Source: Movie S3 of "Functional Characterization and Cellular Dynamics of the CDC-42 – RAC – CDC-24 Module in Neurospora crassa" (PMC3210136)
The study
The authors use mutants, biochemical assays and live confocal imaging to examine two Rho-type GTPases, CDC-42 and RAC, and the exchange factor CDC-24 in the filamentous fungus Neurospora crassa, asking what they do in hyphal growth and where they are in the cell.

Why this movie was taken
It is part of the basic description of where each protein is found in mature hyphae; this one is for CDC-24. The strain expresses CDC-24 tagged with GFP at its N-terminus from the ccg-1 promoter (green). Red is most likely the vital dye FM4-64, used in the paper to stain hyphae and show the Spitzenkörper at the tip; the caption does not name the red channel. No drug treatment is mentioned. Living hyphae were filmed by laser scanning confocal microscopy (inverted agar block method, 100x oil objective). There is one merged panel, with black margins and a white vertical line at its left edge. Scale bar 10 µm. No clock is printed and the frame interval is not stated.

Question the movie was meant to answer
Where is GFP-CDC-24 in mature hyphae, relative to the red stain, and does its distribution change over time?

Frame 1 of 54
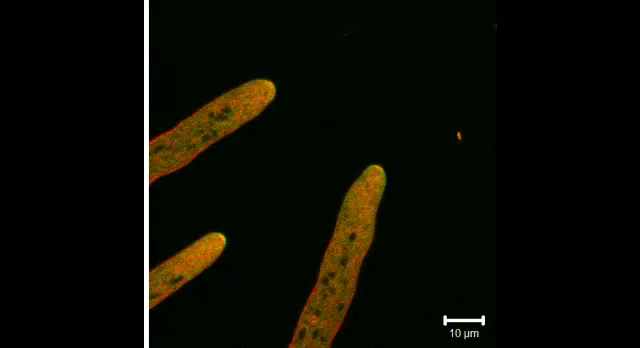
Each of these three Neurospora hyphae is a tube built to extend at one end: motors carry secretory vesicles to the apex, where they gather at the Spitzenkörper and fuse with the dome, adding membrane and wall-building enzymes. Rho-type GTPases mark where this happens. CDC-24 loads CDC-42 and RAC with GTP, so its position at the membrane suggests where they can be activated, although GFP-CDC-24 reports the exchange factor's location and not its activity. The movie asks whether that site stays at the tip over time.

The hyphae are already polarized, with smoothly tapering apices. GFP-CDC-24 forms a thin cap along the apical membrane, sharp in the two lower hyphae and broader in the upper one, while along the flanks the membrane is outlined mainly by the other stain, probably FM4-64. CDC-24 therefore seems to be enriched at the dome over a large cytoplasmic pool, which ccg-1-driven expression may enlarge. In the two lower hyphae the dye also collects in a small spot just inside the cap, probably the vesicle cluster of the Spitzenkörper. Behind the tips, rounded compartments about 2 µm across exclude both signals; they are probably vacuoles or nuclei. Whether the hyphae are elongating cannot be judged from one frame.

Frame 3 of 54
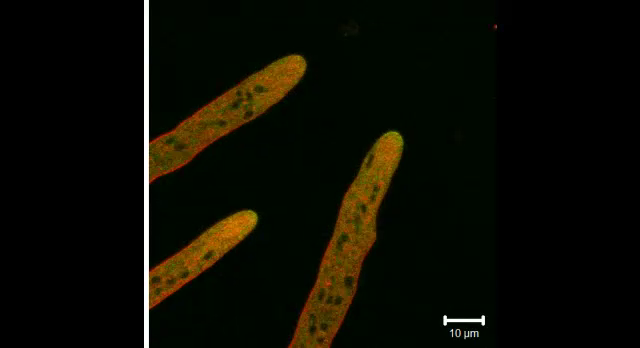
All three hyphae are elongating by apical extension: each tip has advanced about 10 µm in two roughly equal steps, while the bends in the older flanks have stayed put. New membrane and wall must therefore be added in the dome, with turgor probably stretching that young wall before it stiffens.

The dye-rich spot beneath the two lower apices is bright after the first step and no longer resolved after the second. GFP-CDC-24 weakens with it, from about 1.8 to 1.5 times the trunk signal at the lower left tip, but a thin cap still rides on both domes. Because the tips do not slow, and both hyphae change together, a small focal shift is the likelier reason than disassembly. The new flanks carry no comparable cap, so CDC-24 is probably released from aging membrane and recruited again at the tip from the cytoplasmic pool.

The cytoplasm moves up too. In the lower left hypha, a dark compartment keeps pace with its tip; in the right-hand hypha, one now lies about 10 µm behind the apex, where the nearest was previously about 20 µm back. This fits the bulk flow known in Neurospora. Their identity as nuclei or vacuoles remains unsettled.

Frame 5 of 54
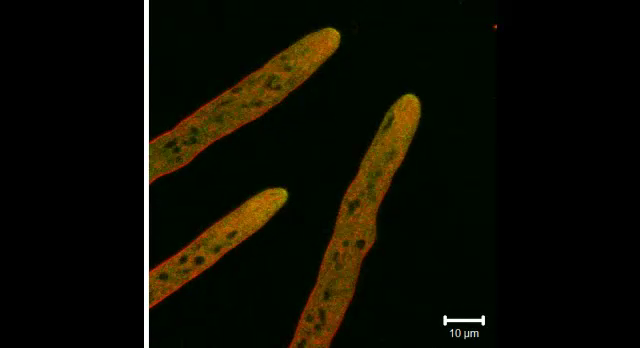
The hyphae carry their cytoplasm forward with the growing tips. All three apices advance another 9–11 µm, much as before, so growth is still steady. In the right-hand hypha, a large dark compartment about 40 µm behind the apex covers about 10 µm and passes a fixed bend in the wall, keeping its distance from the tip. This strengthens the case for bulk flow, probably driven by turgor differences along the hypha, with motors adjusting the position of individual organelles. In the lower left hypha, the leading compartment lags its tip slightly.

GFP-CDC-24 remains at the dome of all three hyphae as a thin rim, about 1.5 times the trunk signal, still weaker in the two lower hyphae than at the start. The dye-rich spot stays unresolved beneath it. Growth does not falter meanwhile, so the polarity site probably persists, partly out of focus, while the membrane beneath it is renewed.

The elongated, changing outlines of some dark compartments, with no distinct dye rim, slightly favour nuclei, but this remains a guess.

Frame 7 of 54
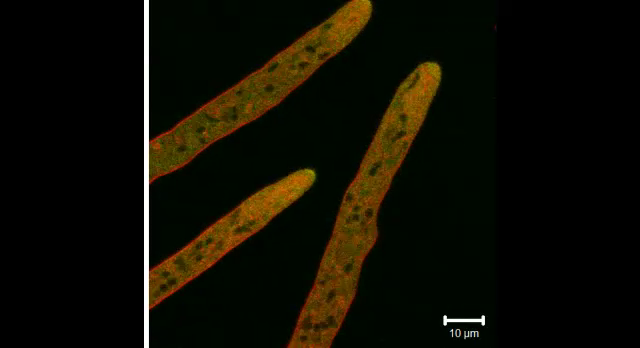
All three hyphae keep extending steadily: their tips advance about 9–11 µm again, in two similar steps, while the older bends stay fixed. GFP-CDC-24 remains at the front, though only as a weak signal: in the lower left hypha the cap sinks nearly into the cytoplasmic level for one step and then returns as a thin rim, and in the right-hand hypha it stays diffuse. Tip speed does not follow this dip, so it is probably optical. The exchange factor still leaves no comparable trail along the new flanks, so its confinement to the dome keeps pace with growth.

Within this shared advance, organelles do not all travel at the tip's speed. In the right-hand hypha, an elongated dark compartment along one flank moves roughly 12 µm and closes from about 9 to 6 µm behind the apex, mostly late in the interval. In the lower left hypha, the compartment-free zone lengthens from about 17 to 22 µm. Bulk flow probably carries most of the cytoplasm, with local flow or motors adding differences, although compartments leaving the focal plane could exaggerate the longer zone.

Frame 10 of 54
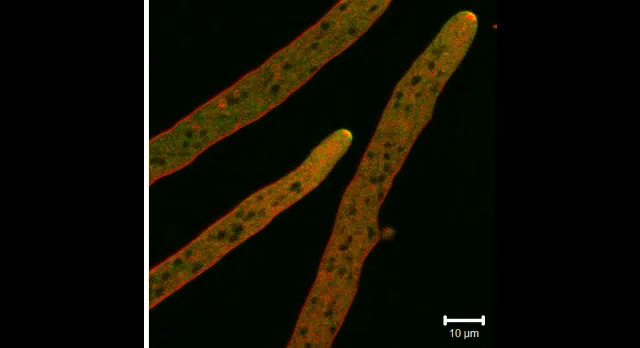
The two hyphae whose tips remain in view show a Spitzenkörper again: the compact dye-rich spot beneath each apex, last resolved in the first two frames, returns in both at the same step and is strongest now. It supports the dye being FM4-64, which labels this vesicle cluster in other Neurospora work (PMC6613077). Its return in two separate hyphae at once, without any change in growth rate, points to a better focal plane more than to a newly assembled cluster.

GFP-CDC-24 sharpens at the same time, from about 1.5 to 1.9 times the trunk signal, into a crescent over the dome around that spot. The dye peak lies just inside the GFP peak, placing the exchange factor mainly at the membrane rather than in the vesicle core. Both tips advance about 14–16 µm over three steps, keeping their earlier pace while changing heading. The right-hand hypha's Spitzenkörper sits toward the side it turns to, consistent with its known steering role.

Beside the old bulge in the right-hand hypha, a blurred, rounded body about 4 µm wide appears faintly, then brightens. It is probably a lateral branch starting outside the focal plane; no CDC-24 cap is resolved there.

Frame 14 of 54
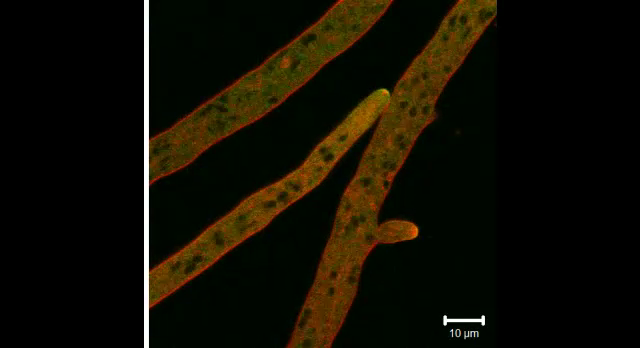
The right-hand hypha has established a second growth site behind its apex. The body beside its old bulge is now clearly a lateral branch: it lengthens by about 6 µm over four steps to roughly 10 µm, with a continuous outline joining it to the parent flank. It grows more slowly than the main tips did, as a young branch still gathering secretory machinery would. FM4-64 becomes concentrated at its apex, suggesting vesicle delivery, and GFP-CDC-24 builds up with it into a thin rim on the dome, reaching about 1.7 times the level behind. The exchange factor has therefore been recruited to the new site while the branch is still short.

In the lower left hypha, the Spitzenkörper spot disappears for two frames while GFP-CDC-24 fills the dome more diffusely, then returns beneath a crescent. Focal drift or brief loosening of the vesicle cluster could explain this. The tip keeps advancing, though at about 3.5 µm per step instead of 5, and now lies against its neighbour; slowing began before contact. No fusion is visible.

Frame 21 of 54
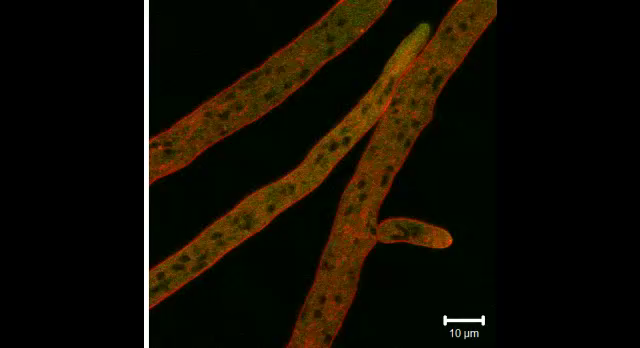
The branch on the right-hand hypha is becoming a working hyphal compartment rather than just an outgrowth: it roughly doubles to about 18 µm, at about 1.3 µm per step, and late in the interval large dark compartments occupy its base. Parent cytoplasm is probably flowing in with its organelles. Its apex first carries a clear GFP-CDC-24 rim, nearly twice the level behind it and comparable to the caps of the main tips, over a dye-rich dome. Both then weaken, the GFP rim to about 1.3 times, while the branch slows only slightly. A smaller apical pool, or a tip tilting out of focus, could explain this.

The lower left hypha grows on past its neighbour at roughly 3 µm per step, slightly slower than before. It runs along the neighbour's flank, with a stained boundary preserved between them, so contact neither stops the tip nor leads to visible fusion. GFP-CDC-24 stays enriched at its dome even when the Spitzenkörper spot is missing. That spot reappears off-centre once, then fades with the crescent as the apex appears narrower; tilt out of the focal plane probably contributes.

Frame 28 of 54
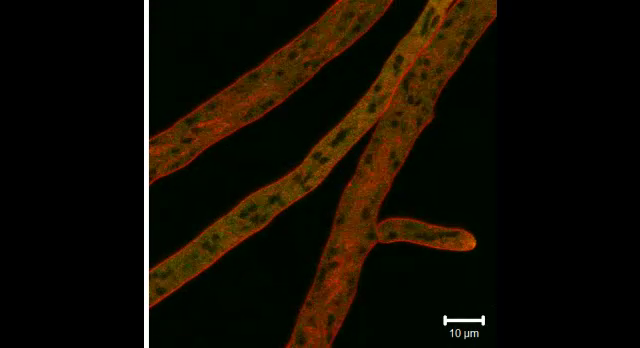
The lateral branch is now the only growing tip in view, and it keeps extending while filling with parent cytoplasm. It lengthens by about 6 µm over seven steps, near 0.9 µm per step, slower than the earlier 1.3. The dark compartments that had occupied its base spread into a row reaching to about 4 µm from the apex. Inflow is probably carrying them, perhaps with motor help. In the second half of the interval the apex brightens again, and GFP-CDC-24 returns as a thin rim, 1.6 to 2 times the level behind it, over the dye-rich dome. The polarity site has therefore either been recharged or come back into focus; growth does not speed up with it.

The lower left hypha's tip leaves the field early, still GFP-enriched at its dome; its compartments keep following.

In the older trunks, internal FM4-64 gathers into streaks along the hyphal axis, probably dye reaching endomembranes such as ER or tubular vacuoles. These maturing flanks still show no CDC-24 band, supporting apical confinement, though bleaching could weaken GFP there.

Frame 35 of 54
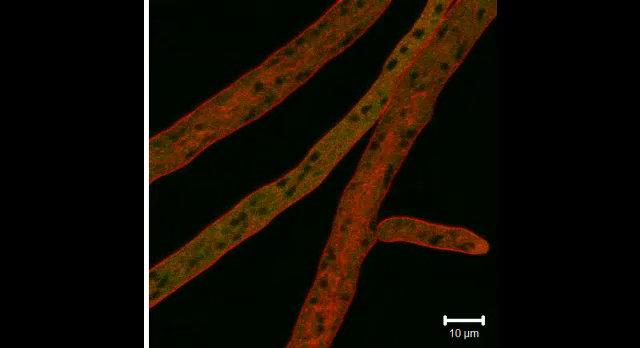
The lateral branch is still extending, but more slowly: its tip advances about 3 µm over seven steps, or 0.5 µm per step, roughly half the previous pace. GFP-CDC-24 loses its rim at the first step of this interval, falling to about 1.2–1.4 times the level behind the apex, and the dye at the dome fades over the following steps as the apex changes from blunt to narrower. Less exchange factor at the membrane and weaker vesicle delivery could together slow growth, but the bulge and shared boundary on the parent hypha also blur, so focal drift probably contributes.

The middle hypha keeps supplying its out-of-view tip. Its dark compartments travel tipward, the best followed at nearly 3 µm per step and others more slowly, as expected from bulk flow modified by local drag or motors.

FM4-64 streaks spread through more of the branch-bearing trunk, consistent with continuing dye transfer to endomembranes. GFP-CDC-24 there remains diffuse, with no flank band, so older membrane still does not visibly enrich it.

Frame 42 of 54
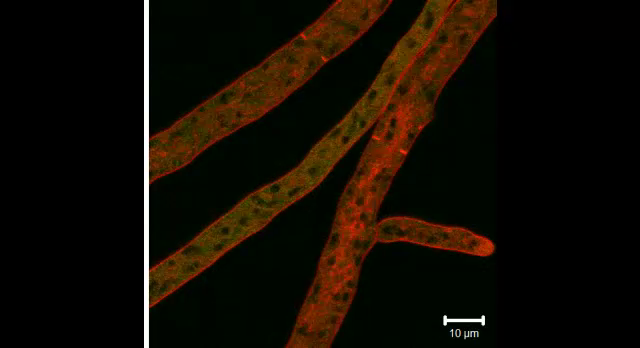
The two outer hyphae have begun building septa in their older trunks, dividing the tube behind the growth zone. In the branch-bearing hypha, faint paired points appear on opposite flanks and become FM4-64-bright bars. The upper hypha follows about two or three frames later. The bars lengthen to roughly 1.5–2 µm per side, but most of the approximately 9 µm diameter remains open. They probably mark a ring of infolding membrane; in other Neurospora work, an actomyosin ring guides such ingrowth as new wall is deposited behind it. Each septum normally keeps a pore for traffic, though closure is not yet visible.

No separate GFP-CDC-24 band is resolved at these sites. Septation in Neurospora depends on a different exchange-factor module, BUD-3 with RHO-4, but overlapping dye could mask weak CDC-24 recruitment.

The branch advances only about 1.5 µm in seven steps, despite a brighter, dye-rich dome, so dome brightness does not predict its growth rate.

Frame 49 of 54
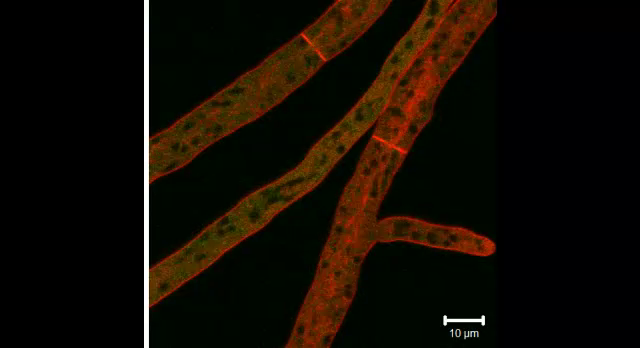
The two outer hyphae close their septa almost completely, each dividing its tube into compartments. The FM4-64-rich bars lengthen inward from both flanks by roughly 0.4 µm per step, without an obvious pause, until each forms a nearly continuous line across the 9 µm diameter. Such opposed ingrowth supports a constricting membrane ring, probably drawn in by actomyosin as wall is laid down behind it. A central pore, typical of Neurospora septa, is not resolved; it may be too small or out of focus.

Traffic continues while the gap narrows: one step before the line closes, a dye-rich axial streak runs through the opening in the branch-bearing hypha. Dark compartments later stretch beside that septum, but similar stretching in the middle hypha, with no septum in view, argues that flow or fusion could cause it.

GFP-CDC-24 still shows no distinct septal enrichment, though the dye could mask a weak signal. The branch barely advances, so its growth has nearly stalled.

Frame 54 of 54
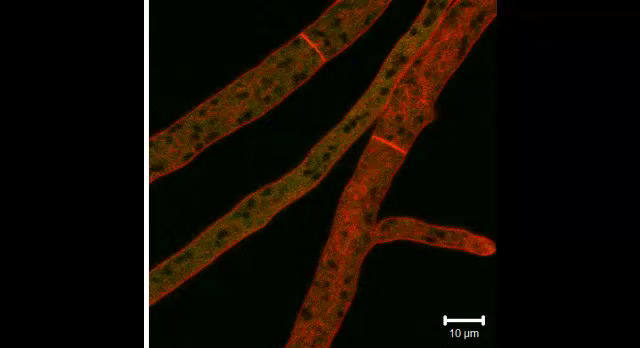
The septa now probably act as partial partitions. Both FM4-64-marked lines, nearly straight at first, bow slightly toward the growing end, by about 0.3 µm and most clearly in the last one or two frames, while their rims stay anchored to the flanks. This would fit slightly higher pressure on the older side, in the direction expected of tipward flow through a narrowing pore, although uneven wall deposition could also curve them and the bend is close to the resolution limit.

In the branch-bearing hypha, the axial dye streak gives way to a more dispersed network beside the septum. Dark compartments empty from roughly 10 µm on its older side, while some remain on the tipward side. Restricted flow would reorganize both, but passage through an unresolved pore or movement out of focus remains possible.

The branch, connected to the older compartment, stays nearly stalled despite its dye-rich dome, which no longer shows a GFP-CDC-24 rim. GFP-CDC-24 remains diffuse in the trunks, without a distinct septal band. Across the movie, its crescents appear at extending apices, those of the main hyphae and of the young branch, supporting a role in tip growth rather than general membrane marking.

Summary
Neurospora hyphae grow by delivering secretory vesicles to the apex, where Rho-type GTPases are thought to direct fusion and wall building. From frames 1 to 10, the leading tips extended at about 5 µm per step. GFP-CDC-24 stayed in a thin apical cap. It was sharpest when a dye-rich Spitzenkörper was also in view (frames 1–2 and 8–10), and both faded together in frames 3–7 while growth continued unchanged. The cytoplasm and its dark compartments followed the tips, probably mainly by bulk flow.

A lateral branch appeared by frame 10 and recruited its own CDC-24 rim by frames 13–14. It slowed from about 1.3 µm per step (frames 14–21) to 0.9 (frames 21–28) and 0.5 (frames 28–35). It then seemed nearly to stall, although its tip had almost reached the field edge. The middle hypha slid past its neighbour without visible fusion. In the aging trunks, FM4-64 spread into internal membranes. Between about frames 37 and 49, two trunks built septa by inward growth, and both septa bowed slightly tipward by frame 54. Real times are unknown because no frame interval is given.

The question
In mature hyphae, GFP-CDC-24 is enriched as a thin crescent at the apical membrane, above a diffuse cytoplasmic pool. It surrounds the dye-marked Spitzenkörper rather than coinciding with it, while FM4-64 alone outlines the flanks. The cap moves with the tip. Its strength varies, from about 1.3 to 1.9 times the trunk signal, together with the Spitzenkörper spot and at the same frames in two hyphae, so a shifting focal plane is the likeliest cause and true cycling is not shown.

The movie answers the location question clearly for fast-growing tips (frames 1–2 and 8–10). It answers the timing question only partly: main tips leave the field, focus drifts and bleaching is possible. The branch carries a CDC-24 rim in frames 13–17 and again in 24–28, but not clearly afterwards. No band is resolved at the septa (frames 37–54), although overlapping dye could hide weak signal.

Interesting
1. The branch's CDC-24 rim comes and goes: nearly twofold in frames 15–17, weaker in 18–23, strong again in 24–28, then largely lost, as growth falls from 1.3 to 0.5 µm per step and nearly stops. The final loss coincides with the slowing, but the earlier dip and recovery hardly changed speed. The fading is fairly certain; whether it causes the slowing, or reflects focus, is not. Test: measure crescent intensity against speed in many branches, using z-stacks and a CDC-24 expression series.

2. Both septa bow toward the growing end by about 0.3 µm in the last frames, and dark compartments thin out on the older side of one. A pressure difference across a narrow pore could explain the bowing. The bend is small and near the resolution limit, so confidence is moderate, and the mechanism is a guess. Test: cut or osmotically shock one compartment, and track nuclei and the pore with markers.

3. The middle hypha keeps a higher GFP-to-dye ratio than both septating trunks at frame 35 (about 0.6 against 0.4). By frame 54 the gap persists for the branch-bearing trunk but has nearly closed for the upper one. It may be at a younger physiological stage, or simply differ in dye uptake or bleaching. Confidence is low. Test: image GFP without dye, alongside a cytosolic reference, and record when septa form.

